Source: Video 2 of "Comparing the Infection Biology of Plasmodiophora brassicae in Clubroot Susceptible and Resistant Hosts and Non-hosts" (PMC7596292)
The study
The authors inoculate ten-day-old seedlings of susceptible hosts, resistant hosts and non-host crops with resting spores of the intracellular protist Plasmodiophora brassicae, and examine the roots by microscopy at set days after inoculation.

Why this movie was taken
It accompanies the imaging of root epidermal cells in a resistant host, Brassica napus ECD10. It is a single greyscale, transmitted-light-type view of living, inoculated root tissue; no fluorescence colour is shown. Parasite stages the paper describes in epidermal cells include uninucleate plasmodia, spherical zoosporangia in clusters, and small secondary zoospores. The movie has 30 frames; frame interval, day after inoculation and scale are not stated for it, and no clock or scale bar is visible.

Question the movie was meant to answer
What, if anything, changes inside the root epidermal cells during the recording, and where?

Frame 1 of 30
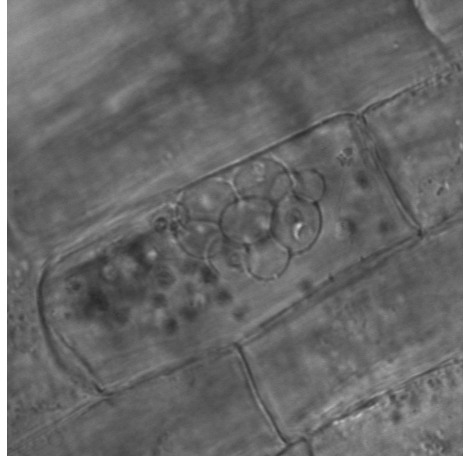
A living root epidermal cell of a clubroot-resistant *Brassica* host is housing the protist *Plasmodiophora brassicae*. The label says *B. napus* ECD10, but the companion movie shows two adjacent cells full of small bodies, which fits this movie's caption better, so the files may be swapped and this host may be *B. rapa* ECD4. From other work, a primary zoospore injects itself through the wall of a root hair or epidermal cell, grows as a host-fed plasmodium and cleaves into zoosporangia. Each makes 4–16 secondary zoospores, and resistant plants can still complete this phase (PMC8792839). Zoospores also escape into the lumen of epidermal cells and can infect the cortex (PMC9751365).

Here the parasite appears to be late in that phase. About ten thin-walled, rounded compartments press together along one side wall, flattened where they touch, as expected of a zoosporangial cluster. Most look clear, suggesting discharge, though a few hold small bodies, and one encloses a ring-like body beside a refractile crescent. Small dark, rounded bodies crowd one end of the cell and a few lie at the other. They are probably released zoospores, and they are about three times as wide as the fine granules in neighbouring cells. A faint thread runs between two of them at the far end. Neighbouring cells lack such clusters. One frame cannot show motility.

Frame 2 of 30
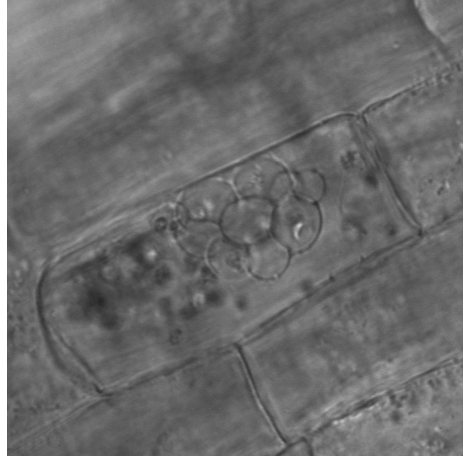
The small free bodies in the infected cell are moving, while the zoosporangial cluster and the host walls stay put, so this is movement within the cell and not stage drift. In the crowded end the bodies shift in different directions: one moves toward the lower side wall and comes into focus as a small granular body, while others rearrange nearer the cluster. That fits zoospores swimming or jostling. At the opposite end, however, several bodies shift together toward the end wall, which looks more like carriage by host cytoplasmic streaming or fluid flow. Host organelles therefore remain a real alternative, and two frames cannot exclude Brownian motion.

Contents also change inside the cluster. The ring-like body beside the refractile crescent loses its clear outline while the crescent stays, and granular material in a lower sporangium changes form. Some sporangia probably still hold mobile zoospores, though focus could contribute. None has visibly opened or emptied.

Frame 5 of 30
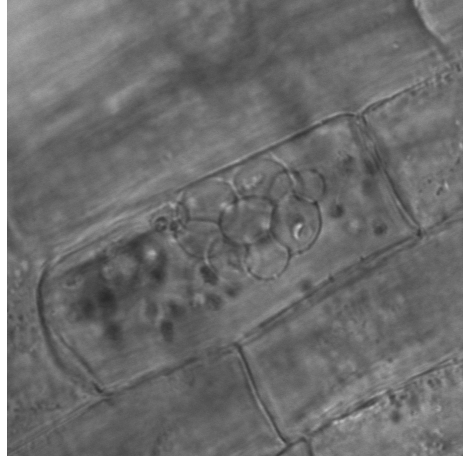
The bodies free in the host cell keep moving independently, which weakens my earlier suggestion that those near the far end wall are carried together by streaming: one works its way back toward the cluster while its neighbour nearer the wall moves only about half as far. In the crowded end, the bodies also separate and regroup without a common direction. A fine thread runs between the uppermost far-end body and the one moving back, and it tilts as they shift. It is probably a flagellum, since secondary zoospores are biflagellate (PMC13588595), although a host cytoplasmic strand is not excluded. Short-range zoospore swimming therefore fits better than jostled host organelles.

Some sporangia also hold mobile contents. In the two beside the side wall, refractile spots gather and separate, always within the wall, and the granular body in a lower sporangium repeatedly changes shape, probably unreleased zoospores turning. The bright crescent keeps its place, but a dark body darkens and fades beside it, so that sporangium is probably not empty. The dark body beside the lower sporangium was already outside, so I see no release.

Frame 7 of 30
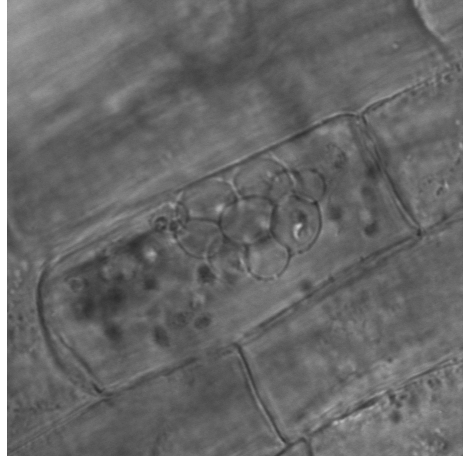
The infected cell's free bodies keep moving separately while the sporangial cluster stays anchored, which fits weakly swimming zoospores. In the crowded end, two bodies move toward the lower side wall, one of them turning granular as it changes depth, while the dark body touching the lower sporangium barely shifts and may be stuck there. At the far end, the body nearest the corner moves back from the wall and the uppermost one shifts toward the cluster. The fine thread between that body and the one beside the cluster follows the move and bends, as a flagellum would, though a slack cytoplasmic strand could also bend.

Some sporangia still hold movable contents. The dark body beside the crescent swings across to its other side and sharpens, probably the ring-like body seen at the start turning; so that sporangium is probably not empty, even if the crescent is residue. In the side-wall sporangium nearer the far end, the refractile spots draw together, then fade to a faint speck near the small sporangia next to it. I see no wall gap or body crossing, so loss of focus is likelier than discharge.

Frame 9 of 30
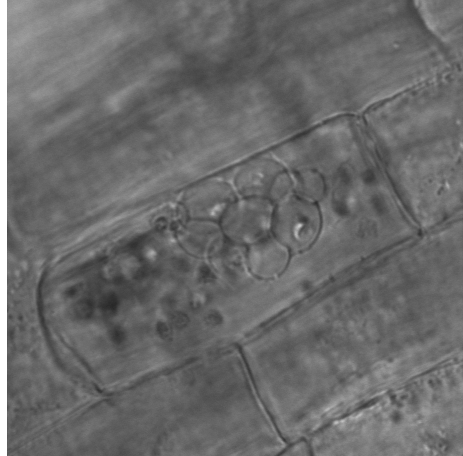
The sporangium on the side wall nearer the far end still holds its contents: the refractile spots that had faded to a speck are clear again near its middle, which supports loss of focus over discharge. Next to it, toward the crowd, a single bright spot resolves into two, and the granular body in the lower sporangium becomes distinct again. These are probably unreleased zoospores turning or shifting depth. The cluster walls stay intact, and I see no body crossing one.

The free bodies change position and depth at different rates. Near the lower side wall, one granular body moves steadily away from the crowd, while its two neighbours mostly shift and return. At the far end, the lowest mobile body goes from dark to ring-like to faintly granular, and two others settle closer together beside the cluster. By frame 9 the lower of those two carries a thread that curves up beside it like a bent tail, strengthening the case for a flagellated zoospore. In contrast, the paired ring-like bodies at the cluster's edge stay put, so they may be attached or enclosed. Short back-and-forth steps alone would not exclude Brownian motion.

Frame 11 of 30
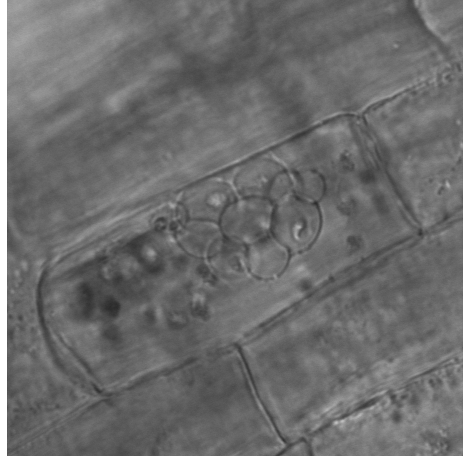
The free bodies in the infected host cell keep dispersing and regrouping individually, so streaming remains a poor explanation. At the far end, the pair beside the cluster separates as one body moves higher up; at frame 10 the other still shows a thread curving away from it, probably a flagellum. The lowest mobile body continues away from the corner along the lower side, and darkens from a pale granular disc to a compact body as its depth changes. The granular body that had been leaving the crowd turns back and ends beneath a refractile spot that has not moved since the start, so the two now look like one capped body. The reversal suits a weakly motile zoospore or Brownian motion. The body against the lower sporangium stays attached but stretches into two granular parts, perhaps two overlapping bodies.

Inside the side-wall sporangium nearer the far end, the spots merge into one bright body and fade to a speck again, supporting contents turning in depth. The crescent narrows as its dark companion fades; only the crescent's position is fixed, and both may belong to one enclosed body. No sporangium visibly opens.

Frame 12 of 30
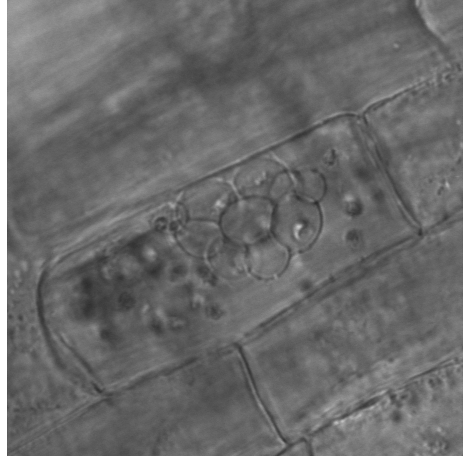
The free bodies take separate steps ranging from almost none to nearly one body width, which suggests weakly motile zoospores in a confined cell, though without a frame interval Brownian motion of some of them remains possible. At the crowd's edge, the granular body that had turned back moves outward again along the lower side of the cell, leaving behind the refractile spot it had overlapped. Because that spot has kept its place throughout, it is more likely a fixed inclusion or attached body than a partner zoospore. A dark body also comes into view near the lower sporangium, probably from another depth. At the far end, the uppermost body moves toward the cluster, while the one near the lower side wall stays put.

Enclosed contents keep turning over: the spots in the side-wall sporangium nearer the far end reappear, its neighbour's bright body shifts toward their shared corner with the central sporangium, and the granular body in the lower sporangium fades. The crescent widens as its dark companion returns, supporting a single body rocking in place. Sporangial walls remain intact, with no release seen.

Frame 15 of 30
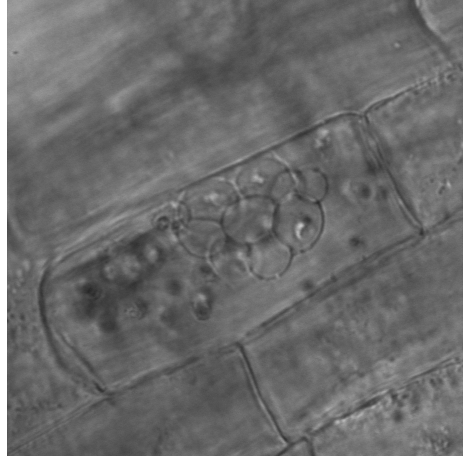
The bodies released into the host cell keep moving singly and changing depth. The granular body at the crowd's edge comes back alongside the fixed refractile spot and ends beneath it, so that the two make one elongated, bright-capped outline beside the lower side wall. Only the granular body has travelled, so this is a zoospore wandering past a stationary object, not two zoospores approaching each other, and overlap cannot show fusion. Nearby bodies fade as they leave focus, so that part of the crowd thins. At the far end, the uppermost body reaches the upper side wall and another approaches the end wall; a short kinked thread shows briefly below one of them at frame 14, perhaps part of a flagellum. The lowest two barely move. Such uneven steps suit weak swimming but do not exclude Brownian motion.

Inside the sporangia, contents turn without escaping. One bright body leaves its corner by the central sporangium for the middle of its compartment, the spots next door merge, and the crescent's dark companion sharpens. Every cluster wall stays intact.

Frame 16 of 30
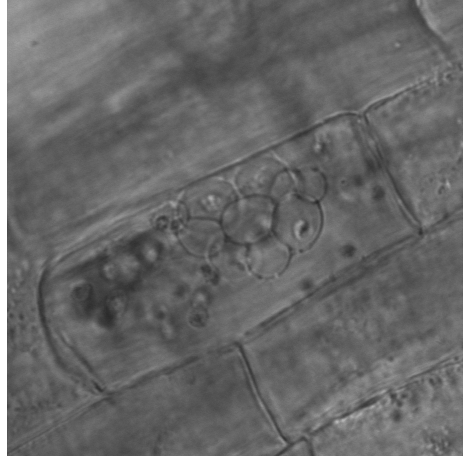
The free bodies keep moving separately, and the granular body at the crowd's edge drops clear of the fixed refractile spot toward the lower side wall. The joined outline was therefore an overlap, and fusion is not supported. The body against the lower sporangium again shows two dark granular parts, strengthening the idea that two bodies overlap there. Deeper in the crowd, a dark body turns ring-like nearer the end wall, while a granular neighbour moves the same way. At the far end, one body steps toward the lower side wall and the cluster, while the stationary body lying on that wall stays put. Such uneven steps fit weak swimming, but a single step cannot separate it from Brownian motion.

Inside the cluster, the merged spots in the side-wall sporangium nearer the far end fade, while the bright body in its neighbour, nearer the crowd, resolves into several spots, and the dark companion settles into the crescent's hollow. Contents are probably turning in depth, as no visible opening or crossing indicates release.

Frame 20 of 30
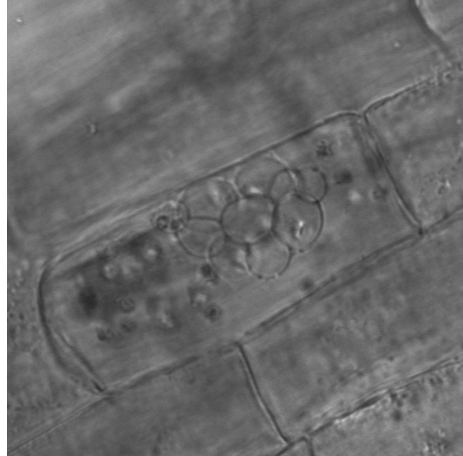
The infected cell's free bodies keep wandering: the granular body at the crowd's edge stays alongside the fixed refractile spot, overlapping another dark body there, then comes clear. Nothing in this contact supports zoospore fusion. Deeper in the crowd, two granular bodies come into view toward the lower side wall. At the far end, one body slides on toward the crescent-bearing sporangium and blurs there, while the body on the lower side wall stays put. The slider has kept much the same heading since frame 6 and covered about four body widths, more persistent than the other bodies; directed swimming fits this better than Brownian motion, though slow flow could contribute.

Enclosed contents are still mobile. In the side-wall sporangium nearer the crowd the spots become ring-like, then gather toward its neighbour, whose own bright body regroups and ends against the central sporangium. The crescent straightens, and a faint dark area now lies on its other side, making inert residue less likely. No wall opens.

Small specks also drift over the tissue beyond the upper side wall. One holds a single heading, as host streaming or drift in the mounting medium would.

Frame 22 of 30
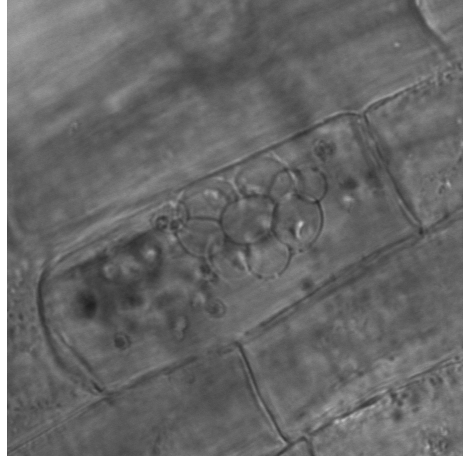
The free bodies in the infected cell keep moving separately, which fits weakly motile zoospores. At the crowd's edge, the granular body moves slightly away from the fixed refractile spot and changes from dark to a pale, thin-rimmed disc; a shift in depth explains this more easily than a structural change. Nearer the end wall, two granular bodies are replaced by one darker, rounded body, so they may overlap or one may have left focus. At the far end, a dark body steps down from the cluster and a thread trails beside it at frame 21, while the granular body near the end wall is no longer distinct. The body that slid toward the crescent-bearing sporangium stays there as a faint blur, and the one on the lower side wall does not move.

In the side-wall sporangium nearer the crowd, contents spread under its upper wall, then regather as several spots, and the crescent's dark companion sharpens on the side away from its hollow, so enclosed material still moves. The cluster walls remain continuous, with no release seen. Outside the cell, the speck keeps travelling the same way and fades, unlike the reversing bodies inside.

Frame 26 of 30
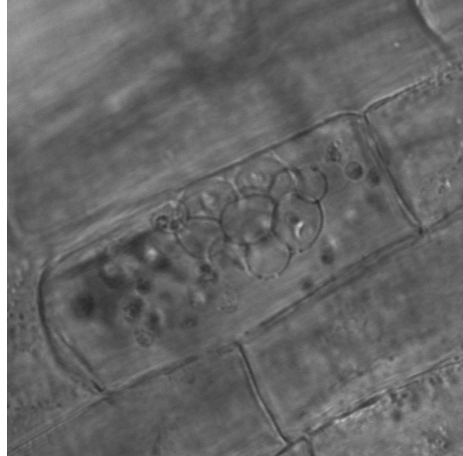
The free bodies in the infected cell keep shifting singly and through depth, so the visible number rises without evidence of new release. In the crowd, several dark bodies come into focus mid-interval and then turn granular, while the pale granular body moves farther from the fixed refractile spot and fades. The same crowd thinned earlier, so these are probably existing zoospores rising from another depth. The body against the lower sporangium hardly moves.

At the far end, one blurred body sharpens into a rounded, bright-rimmed one as it nears the uppermost body, and a thin, curved tail longer than the body extends from it in frames 25 and 26. Its changing curve is the clearest sign yet of a flagellum, and so of a zoospore rather than a host organelle. Just outside the crescent-bearing sporangium, a body darkens and moves outward. It could suggest discharge, but a faint blurred body had stayed in that place since frame 19–20, the crescent stays inside and the wall shows no gap, so it is probably the same free body returning to focus. In both sporangia along the side wall, bright contents regroup into new shapes while remaining enclosed.

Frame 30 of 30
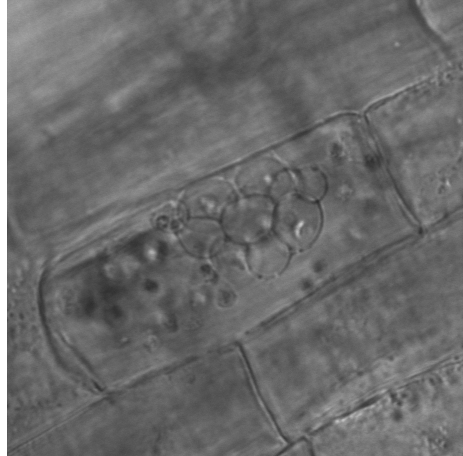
The infected cell ends the recording with its small bodies still moving and its sporangial cluster intact. The pale granular body at the crowd's edge had only left focus: it sharpens, edges nearer the fixed refractile spot without rejoining it, and ends about one and a half body widths away as a thin-rimmed, granular body. Two granular bodies darken near the lower side wall and fade again, probably by changing depth. At the far end, the tailed body passes the uppermost one and travels to the end wall, its curved thread visible again at frame 28, while the body outside the crescent-bearing sporangium edges toward the stationary one on the lower side wall.

Inside the sporangia, the contents nearer the crowd become ring-like and regroup; in the side-wall sporangium nearer the far end they stretch, fade and return as one spot, and the crescent bends and recovers.

Motion thus persists both inside and outside sporangia, without visible release, fusion or division. Flagellated, weakly motile zoospores fit best for the far-end bodies; for bodies without a visible thread, Brownian motion and host origin are less likely but not excluded.

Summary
From other work, *Plasmodiophora brassicae* grows in a root epidermal cell as a host-fed plasmodium, then cleaves into zoosporangia whose secondary zoospores can infect deeper tissue (PMC8792839). This cell, of a resistant *Brassica* host, already holds about ten clustered sporangia at frame 1. Most look clear and have probably discharged. Small free bodies, probably zoospores, occupy both ends of the cell.

From frame 2 to frame 30 these bodies move individually, reverse and change depth, while the cluster and host walls hold their arrangement. Thin threads, probably flagella, accompany far-end bodies (frames 1–10, 21 and 25–28). One body slides about four body widths from the end wall toward the cluster (frames 6–20). At the crowd's edge a granular body wanders to and from a fixed refractile spot, overlapping it at frames 11 and 15. Contents of a few sporangia also regroup: in the side-wall sporangium nearer the far end, spots fade by frame 7 and return by 9; in its neighbour they become ring-like between 16 and 20; the crescent bends and recovers. I saw no discharge, fusion or division. The movie catches a late sporangial stage in motion, but no stage transition. Real times are unknown.

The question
The movie answers partly. Two things change inside the infected cell: free bodies shift at both ends (frames 2–30), and material moves within a few sporangia, chiefly two along the side wall, the one holding the crescent and a lower one (frames 2–30). Sporangial number and wall continuity do not visibly change. Flagellated, weakly motile zoospores fit best: some bodies carry curving threads, and all are about three times as wide as the fine granules of neighbouring cells. Without a frame interval or scale, Brownian motion of the threadless bodies remains possible. The movie cannot show how the bodies got there, or whether resistance affects them. Only one cell here has a sporangial cluster, whereas the companion movie shows two adjacent cells full of moving bodies; the two files are therefore probably swapped, and this host may be *B. rapa* ECD4.

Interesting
Sporangia in one cluster differ: most look clear while a few hold moving contents (frames 2–30). Zoospores may mature or leave asynchronously, or some may be trapped. Empty and filled sporangia also occur together in resistant Chinese cabbage (PMC8792839). I am confident of the movement, less of its cause. Longer, faster imaging with nuclear and flagellar labels would test this.

Some bodies stay put while neighbours move: one on the lower side wall, one against the lower sporangium, the paired ring-like bodies at the cluster's edge and the refractile spot in the crowd (frames 1–30). They may be attached, encysted, dead or host material. Their immobility is clear, its meaning a guess; viability dyes, parasite-specific labelling and z-stacks would help.

Sustained directional streaming is not evident in the infected cell, although a speck beyond its upper wall holds one heading from frame 17 to 25. The infected cell's cytoplasm may be depleted or its vacuole disrupted, but thin streaming layers could lie out of focus, and the speck may lie in the medium. My confidence is low. Fluorescein diacetate, plasmolysis and a tonoplast marker, compared with uninfected cells and a susceptible host, would test it.

